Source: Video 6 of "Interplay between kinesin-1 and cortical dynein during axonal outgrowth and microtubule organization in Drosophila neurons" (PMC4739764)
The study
The authors culture neurons from Drosophila larval brains, and also use S2 cells, to ask how microtubules are oriented in growing processes and what motor proteins do in this. They follow markers of microtubule plus-ends and minus-ends.

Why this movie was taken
It reads microtubule orientation in axons at different culture ages. Primary neurons from third-instar brains, with no knockdown or drug mentioned, express ubi-EB1-GFP (greyscale). EB1 marks growing plus-ends as moving comets, so comet direction shows which way a microtubule points. Neurons cultured for 4 h, 21 h and 48 h are shown; after a title card they seem to follow one another rather than sit side by side (inferred from two frames). Arrows are added by the authors; in the matching figure green means comets moving toward the neurite tip (plus-end-out) and magenta toward the cell body (plus-end-in). Methods give one image every 2 s for 1 min for EB1 series, by spinning disk confocal. Scale bars 10 µm.

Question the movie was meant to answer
In which directions do EB1 comets travel along the axon at each culture age?

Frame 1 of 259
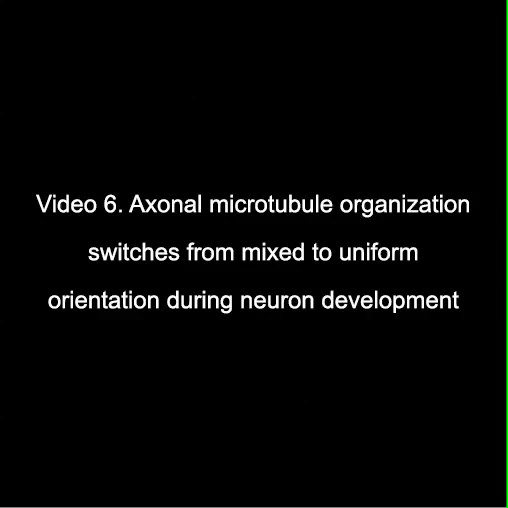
A young *Drosophila* neuron builds its axon around microtubules, polar polymers that grow mainly at their plus-ends and serve as directional tracks: kinesin-1 walks toward plus-ends, dynein toward minus-ends. The way these tracks point therefore decides which motor carries cargo out to the tip and which brings it back. Mature axons are known to hold nearly uniform plus-end-out arrays. A newly forming process need not, because kinesin-1 can also slide microtubules against one another and push some outward with their minus-ends leading, while dynein anchored at the cortex is thought to send such misoriented microtubules back to the cell body.

EB1-GFP reads this polarity because EB1 recognises the freshly added tubulin at a growing end and leaves as that lattice matures, so each growing plus-end should appear as a short-lived comet. Comets heading for the tip mark plus-end-out microtubules, and those heading for the cell body mark plus-end-in ones; microtubules that are paused or shrinking go uncounted. Separate neurons at 4, 21 and 48 h will test whether polarity changes with age.

No neuron is visible yet. The title card states the authors' conclusion, a switch from mixed to uniform orientation, which the comets have still to show.

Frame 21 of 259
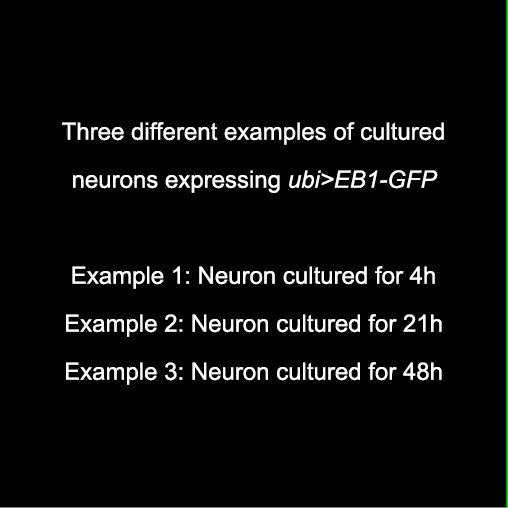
No neuron has appeared yet, so the microtubules still show nothing about their polarity. The card confirms three different neurons, at 4, 21 and 48 h in culture, so any switch will be inferred by comparing cells of different ages, not by watching one axon reorganise its array.

Those ages probably sample distinct phases: dissociation strips larval brain neurons of most of their processes, so a 4 h cell should be early in building a new one, while a 48 h cell has had time to sort its microtubules. The *ubi* promoter drives EB1-GFP broadly and at all three ages, so a difference in comet direction should reflect microtubule orientation and not the reporter switching on. Unbound EB1-GFP will also fill the cytoplasm, and only spots that move steadily along the process can be read as growing plus-ends.

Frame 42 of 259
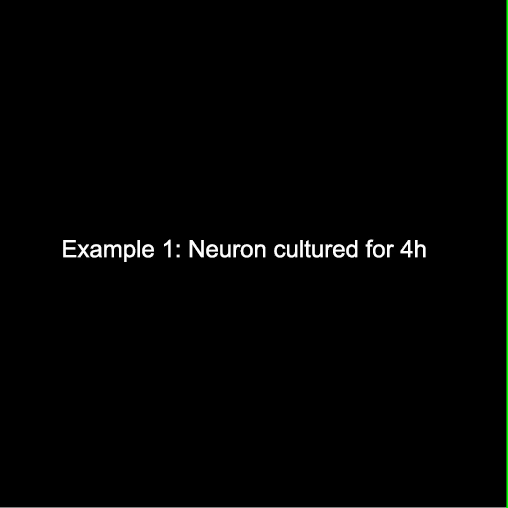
The 4 h neuron is announced but not yet shown, so its microtubules still give no evidence of polarity; the separate card does support the examples following one another.

At this age kinesin-1 sliding is probably at its strongest. If it pushes some microtubules outward minus-end first faster than cortical dynein can clear them, comets should run both toward the tip and toward the cell body within the same process. If the array is already sorted, nearly all should run outward.

Sliding also carries a comet along with its microtubule, so comet speed would combine growth and transport. In other fly neurons plus-ends grow at roughly 0.1–0.2 µm per second, so a comet should advance only a few tenths of a micrometre between images, and its direction must be judged over several.

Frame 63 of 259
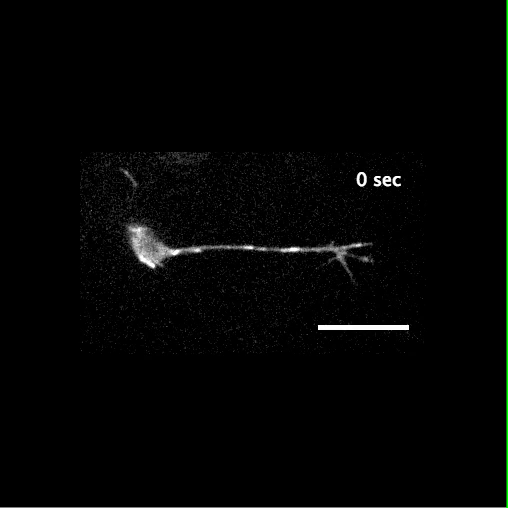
The 4 h neuron has already polarised into a small cell body with one unbranched axon about 18 µm long, ending in a growth cone with several thin processes. A much fainter thin process also rises from the other side of the cell body, poor in EB1 and so probably with few growing plus-ends. That is further along than "early" suggested: if the axon all grew since plating, it averaged at least 4–5 µm per hour, although a stump retained after dissociation may have given it a start.

EB1-GFP gathers in short streaks where the axon leaves the cell body, along the shaft and in one growth cone process, over a dimmer, probably unbound pool. These streaks are probably growing plus-ends, so microtubules seem to be polymerising along the whole axon and reaching into the growth cone, where they could support its advance. The longer streaks may be several ends overlapping in a narrow bundle. The bright edge of the cell body may be plus-ends against the cortex.

At 0 s nothing has moved yet, so polarity remains unread.

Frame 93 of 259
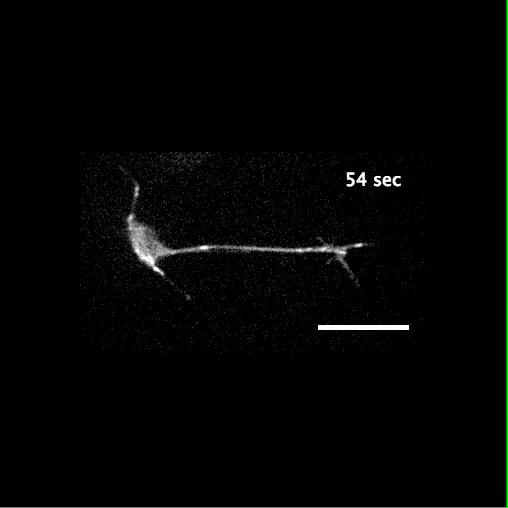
The young axon's microtubules point both ways: EB1 comets run toward the cell body as well as toward the tip within the same shaft. One starts about three-quarters of the way along and moves some 4 µm inward between 0 and 22 s, at about 0.17 µm per second. A tipward comet meets it near 10 s, and movement continues in both directions; the clearest tipward track covers about 10 µm and nears the growth cone by 54 s. A second inward comet sets off in the proximal shaft at about 44 s. Other comets move tipward along a strand split from the main bundle and into growth cone processes. Mixed polarity fits the idea that kinesin-1 sliding outpaces dynein clearance in young axons, though no motor is visible here.

Plus-ends also leave the cell body by other routes. A comet at its edge travels about 4 µm in 36 s (0.12 µm per second) into a thin process whose faint outline already extends ahead of it at 2–6 s, so this microtubule probably invades an existing filopodium rather than pushing out a new process. A second comet follows from about 12 s, and the first dims near the tip, as if growth had paused. From about 34 s EB1 also enters the faint thin process seen at the start on the other side of the cell body.

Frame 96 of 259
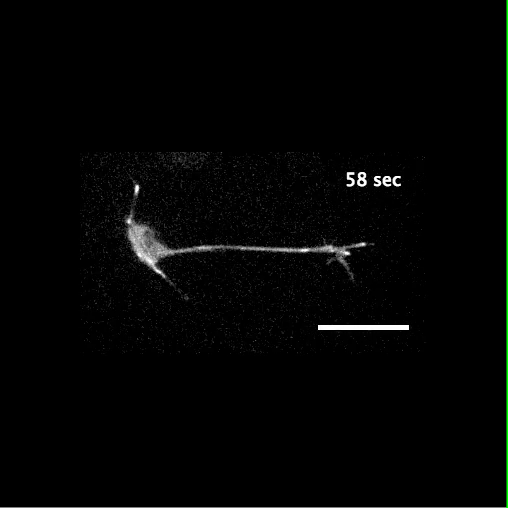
The distal axon's plus-ends are growing outward, while an inward-growing plus-end nearer the cell body comes to the end of its run. An EB1 spot behind the growth cone, another at its base and a third in its leading process each move tipward by about 0.5 µm in 4 s. That is roughly 0.12 µm per second, the pace expected of polymerisation, so these microtubules are plus-end-out.

In the proximal shaft, the comet that set off toward the cell body at about 44 s shifts slightly further inward, then dims and spreads. Its loss of EB1 suggests that this plus-end-in microtubule has slowed or stopped growing. Both polarities were therefore active in one axon up to the last few seconds.

The growth cone's side process shortens by over half a micrometre while plus-ends advance beside it, probably through actin remodelling. The tip of the thin process that the first cell-body comet invaded makes no clear advance, supporting the pause, although EB1 persists at its base. In the thin process on the other side of the cell body, EB1 moves farther out.

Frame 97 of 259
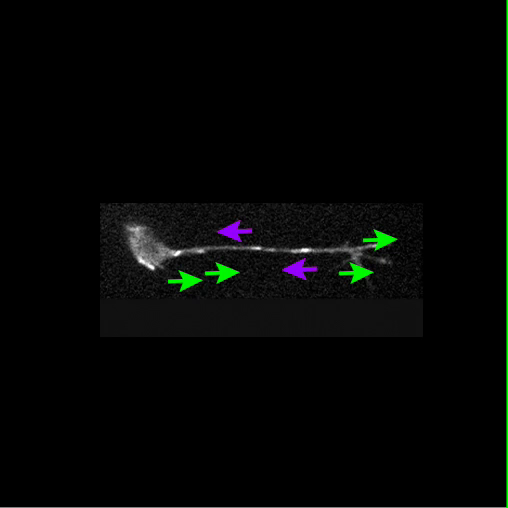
The 4 h axon contains microtubules of both polarities, and the authors' arrows agree with the comets I followed. This still is the neuron returned to its first moment, 0 s, so the thin processes on its cell body have not retracted; EB1 had not yet run along them.

Four arrows point outward, two near the axon's base and two at the growth cone. Two point inward, about two-fifths and three-quarters of the way along the shaft. The second lies where the comet that ran 4 µm inward over the first 22 s began. The first has no bright EB1 spot beside it in this still, but inward comets pass just distal and just proximal to it after 38 s, so it probably stands for one of those. Opposite polarities share the same stretch of bundle, since tipward comets pass through the region marked by the second arrow. Kinesin-1 sliding could have pushed microtubules there minus-end first, before cortical dynein cleared them, though nucleation within the axon could also produce them.

Six arrows are not a census, because several further comets cross this axon within the minute.

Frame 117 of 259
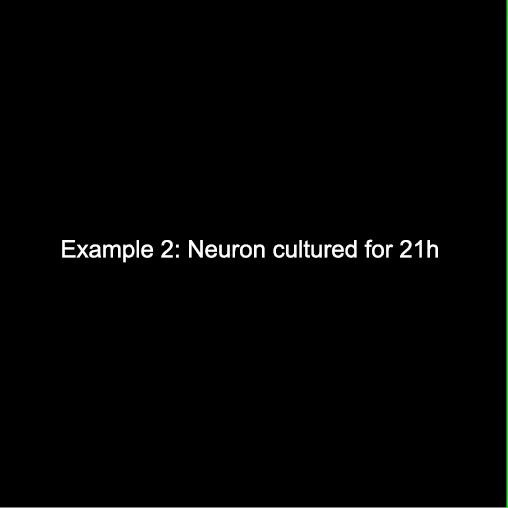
The 4 h neuron has given way to the card for a different neuron, cultured for 21 h and not yet visible, so its microtubules say nothing about polarity yet.

Seventeen more hours in culture could make an array more uniform in several ways. Cortical dynein could return minus-end-out microtubules to the cell body, misoriented microtubules could depolymerise without being replaced, or new plus-end-out ones could outnumber them as the axon lengthens. All three would leave fewer comets heading for the cell body, so comet direction alone cannot tell them apart; that needs the motor knockdowns.

Where any remaining inward comets lie may still be informative. If sorting is only partly complete at 21 h, they might persist mainly toward the tip, where kinesin-1 could still be delivering microtubules by sliding, while the older proximal shaft is already plus-end-out. That is a guess for the coming frames to test.

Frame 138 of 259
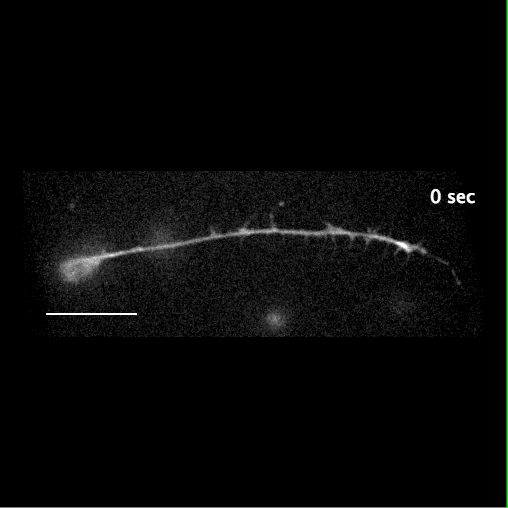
The 21 h neuron has built a single long axon, about 34 µm from the cell body to a bright distal swelling and some 7 µm more along a thin leading process. That is roughly twice the 4 h axon, although five times the culture age implies slower average extension, about 2 µm per hour. These are different cells, so growth may have slowed or simply varied.

EB1 is strongest in the distal swelling, probably the growth cone or its neck. Many plus-ends may converge there, as expected if microtubules grow outward, but a thicker volume of unbound EB1-GFP would also look bright. Short streaks in the leading process could be plus-ends reaching ahead. Fine side processes, commonest along the distal half, are probably actin-based filopodia, and their faint signal need not mean microtubules have entered.

The shaft's nearly continuous signal hides individual comets, and at 0 s nothing has moved, so polarity is still unread.

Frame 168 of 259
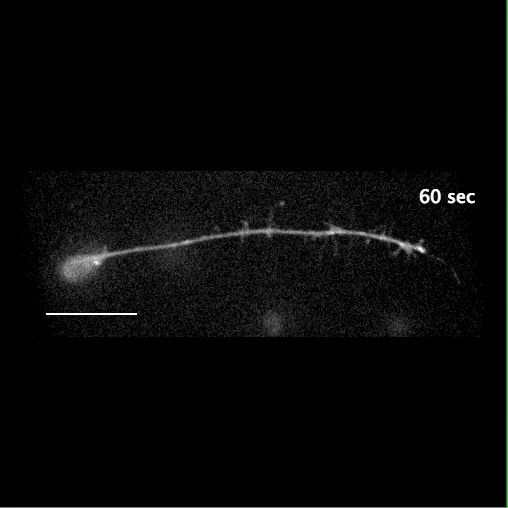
Plus-ends in the 21 h axon still grow in both directions, with outward growth more common. An EB1 streak at mid-axon moves about 1 µm toward the tip between 10 and 20 s and keeps going to the end of the minute. Another comet passes it and runs the opposite way, about 4 µm toward the cell body by 40 s, and a second runs over 3 µm inward through the proximal half from about 32 s. All move at about 0.11 µm per second, as expected of polymerisation, so plus-end-in microtubules lie among plus-end-out ones in the middle and proximal shaft. Near the cell body, a further comet moves outward.

In the distal swelling, by contrast, the clear comets run outward: its bright EB1 shifts out the far side by 30 s. The swelling then dims while its shape persists, so much of its earlier brightness came from plus-ends, not just unbound EB1-GFP in a thicker region. New streaks arrive behind it by 40 s, suggesting repeated growth into this region, yet the leading process does not lengthen. Microtubule growth here seems to renew the array rather than immediately extend the axon.

An EB1 spot persists where the axon leaves the cell body, its direction unclear.

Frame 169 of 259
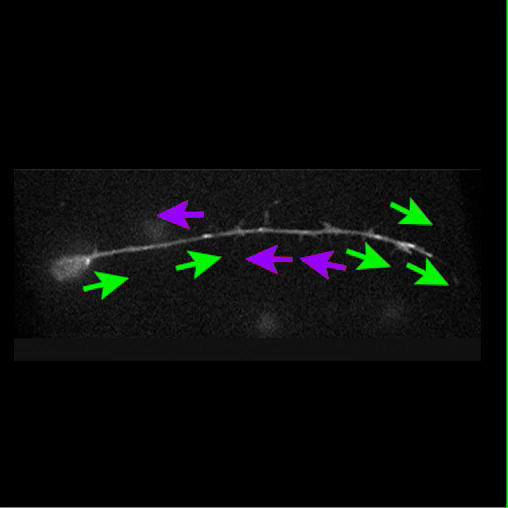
The authors' arrows agree that the 21 h axon still holds microtubules of both polarities: five mark comets heading for the tip and three for the cell body. The 4 h neuron had four and two, so these small, selected counts show no clear sorting between the two ages.

The inward arrows lie about a quarter, half and two-thirds of the way along the shaft, while the last fifth carries only outward ones. The first two cover the stretches where I followed inward comets; the third lies where the mid-axon one began, and I cannot match it to a separate comet. That contradicts my guess that misoriented microtubules would persist mainly near the tip and the proximal shaft would be sorted first. However, EB1 marks only the plus-end: a minus-end-out microtubule could reach the distal axon while its comet sits well behind. Kinesin-1 sliding may have outpaced dynein clearance, or microtubules may have nucleated locally.

This still is the same neuron as it stood at 34 s, so the altered EB1 pattern near the tip is not new growth.

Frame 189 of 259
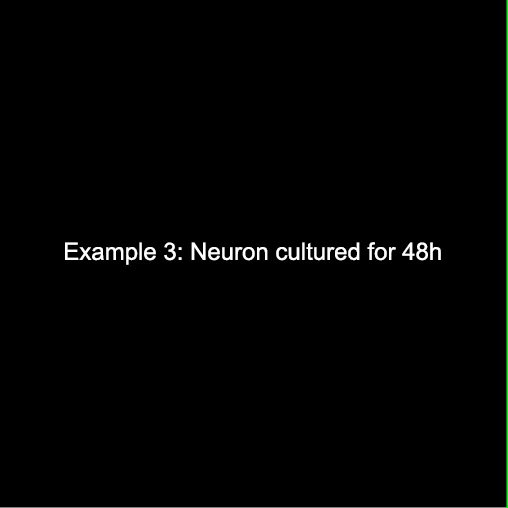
The 21 h axon adds no new evidence: its plus-ends stay exactly in place beneath the arrows because the image is held still, so this is not a pause in microtubule growth. The next neuron, cultured for 48 h, is announced but not yet visible.

With both younger axons marked as mixed, any switch to a uniform array would have to show between 21 and 48 h. A plausible cause is a changing balance between motors: in other work on fly neurons, kinesin-1 sliding declines as neurons mature, so cortical dynein could clear minus-end-out microtubules faster than new ones arrive. A sorted array would let kinesin-1 carry cargo consistently to the tip and dynein carry it back, whereas mixed tracks allow either motor to run both ways.

If sorting is complete, comets should head tipward along the whole 48 h axon, including the middle of the shaft, where the 21 h neuron had inward ones. One cell can illustrate that, but cannot establish the timing.

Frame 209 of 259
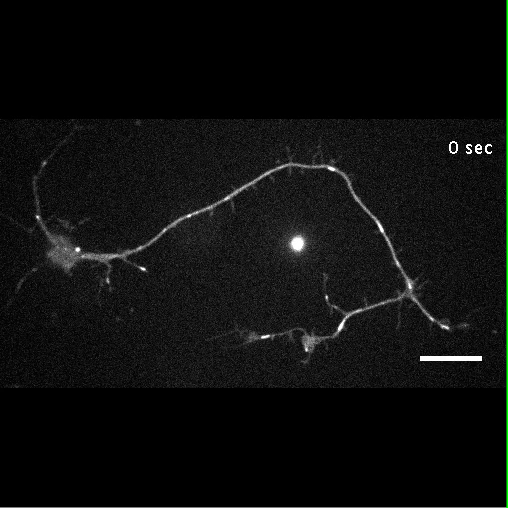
The 48 h neuron has built a much larger branched axon, running about 68 µm to a fork and then roughly 29 µm along its longer branch. That averages about 2 µm per hour since plating, similar to the 21 h cell, so these three neurons need not reflect steadily slowing growth.

EB1 is concentrated in discrete streaks along the distal shaft, at the fork and in several branches and their endings, so growing plus-ends probably serve many endings at once. The streaks stand out more than at 21 h, perhaps because fewer ends are growing per length of axon, and should be easier to follow.

A thinner process of about 20 µm leaves the other side of the cell body and also carries EB1 spots. It might be an immature dendrite; fly dendrites are known to become mostly minus-end-out, so inward comets there would not count against a sorted axon. At 0 s, polarity is still unread.

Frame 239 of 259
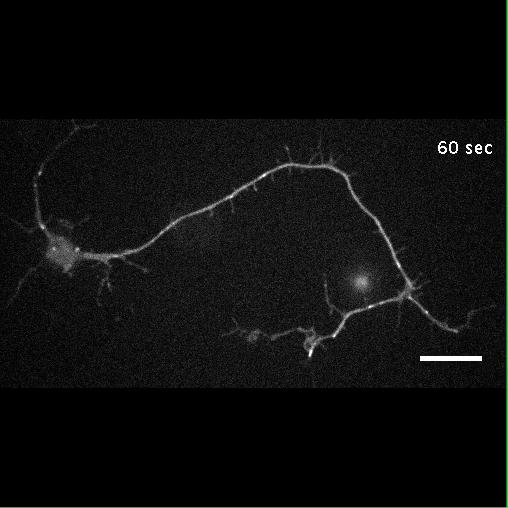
The 48 h axon's plus-ends grow toward the tips wherever I can clearly follow them, so its distal microtubules look plus-end-out. The clearest comet starts where the longer branch bends and moves about 7 µm in 60 s, ending in a small process beyond the terminal swelling. That is 0.12 µm per second, as expected of polymerisation. EB1 in the distal shaft shifts about 7 µm toward the fork at a similar pace, EB1 at the fork passes into the shorter branch within 30 s, and more comets appear in the longer branch by 50 s. Both branches therefore keep receiving growing ends.

Growth at endings is transient: EB1 reaches the tip of a short side process near the cell body and is gone by about 15 s, yet the process remains, so its microtubule probably paused or began to shrink.

No clear inward comet crosses the axon, which fits a sorted array, since inward comets stood out in both younger neurons. The proximal shaft is harder to read: its EB1 signal is weak, and a faint inward streak there hardly exceeds the noise.

The opposite thin process differs. A comet creeps outward in the first 15 s, and another moves about 2 µm toward the cell body between about 22 and 60 s. Its array therefore looks mixed, as reported for young fly dendrites (PMC3570434).

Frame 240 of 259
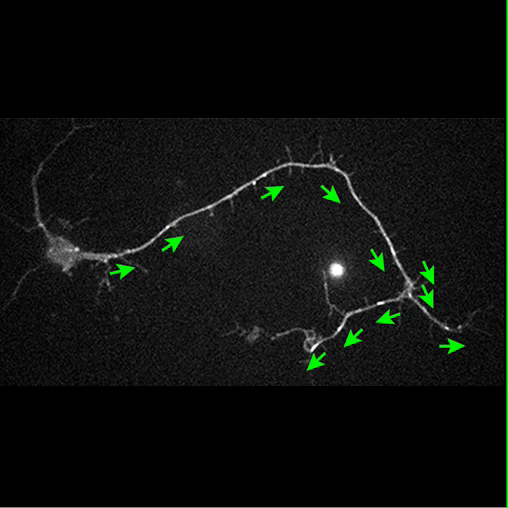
The 48 h axon appears to have a uniformly plus-end-out array: all eleven of the authors' arrows mark comets heading for the tips, from the axon's base through mid-shaft and the fork into both branches. The proximal shaft, which I could read only poorly, is included, as is mid-shaft, where the 21 h neuron had inward comets. The outward calls in the distal shaft and branches agree with comets I followed.

The 4 h and 21 h cells together had five inward comets among fourteen; at that proportion, about four of these eleven would run inward. Their absence supports a sorted array, probably because cortical dynein has cleared misoriented microtubules while kinesin-1 sliding has declined, though comet direction cannot separate this from selective loss or new outward growth. With such tracks, kinesin-1 could supply both branches without cargo being misdirected.

This is the same cell as it stood at 48 s. One neuron and selected comets cannot exclude rare inward ones. The opposite thin process, where I saw growth both ways, is unmarked, so the uniform array is a claim about the axon and not the whole neuron.

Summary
*Drosophila* neurons build axons on microtubules whose orientation sets the direction in which kinesin-1 and dynein carry cargo. EB1-GFP marks plus-ends only while they grow. In the 18 µm axon of the 4 h neuron, comets ran both ways in one shaft: one moved about 4 µm toward the cell body in 22 s, past another heading for the growth cone. EB1 also ran out from the cell body into thin processes. At 21 h, two comets moved 3–4 µm toward the cell body through the middle and proximal shaft, while outward ones were more common and refilled the distal swelling by 40 s, without lengthening the leading process. The 48 h axon was branched, and every clear comet ran outward, one travelling about 7 µm in 60 s.

Most followed comets moved at about 0.1–0.17 µm per second, as expected of polymerisation. Sorting by cortical dynein as kinesin-1 sliding declines (reported for maturing fly neurons, PMC7021487) could explain the difference. The movie shows no motors and follows three different cells, but in the paper's dynein-knockdown movie the authors mark comets both ways in 48 h axons and only outward in the control.

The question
Comets run both ways at 4 h and 21 h, and only outward, as far as can be seen, at 48 h. The arrows mark four outward and two inward at 4 h (frame 97), five and three at 21 h (frame 169), and eleven of eleven outward at 48 h (frame 240). I could follow outward comets at all three ages and inward ones at 4 h (frames 63–96) and 21 h (frames 138–168), so the mixed arrays do not rest on the arrows alone. With one neuron per age and selected comets, the result illustrates a switch between 21 and 48 h but cannot establish its timing or exclude rare inward comets; the proximal 48 h shaft is hard to read. There is no sign of gradual sorting between 4 and 21 h.

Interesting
1. At 4 h, a comet advances about 4 µm from the cell body along a thin process whose faint outline already lies ahead of it, and EB1 later enters a second process that was present from the start. Microtubules seem to invade existing filopodia and may stabilise them. I am fairly sure of the advance and the order, unsure of the consequence. Imaging EB1 with membrane and actin markers, with and without low-dose vinblastine or kinesin-1 knockdown, would test it.

2. At 21 h, plus-ends repeatedly reach the distal swelling while the leading process does not lengthen. Actin may limit extension there, so that microtubule growth mostly renews the array. Confidence is moderate over one minute; longer imaging with acute actin disruption would test it.

3. At 48 h, a thin process opposite the uniformly outward axon carries comets in both directions. It may be an immature dendrite, so the axon may be sorted while another process of the same cell is not. I am fairly sure of the inward comet, but few comets make this weak. Kymographs of axons and thin processes from many cells, with a dendrite marker, would test it.

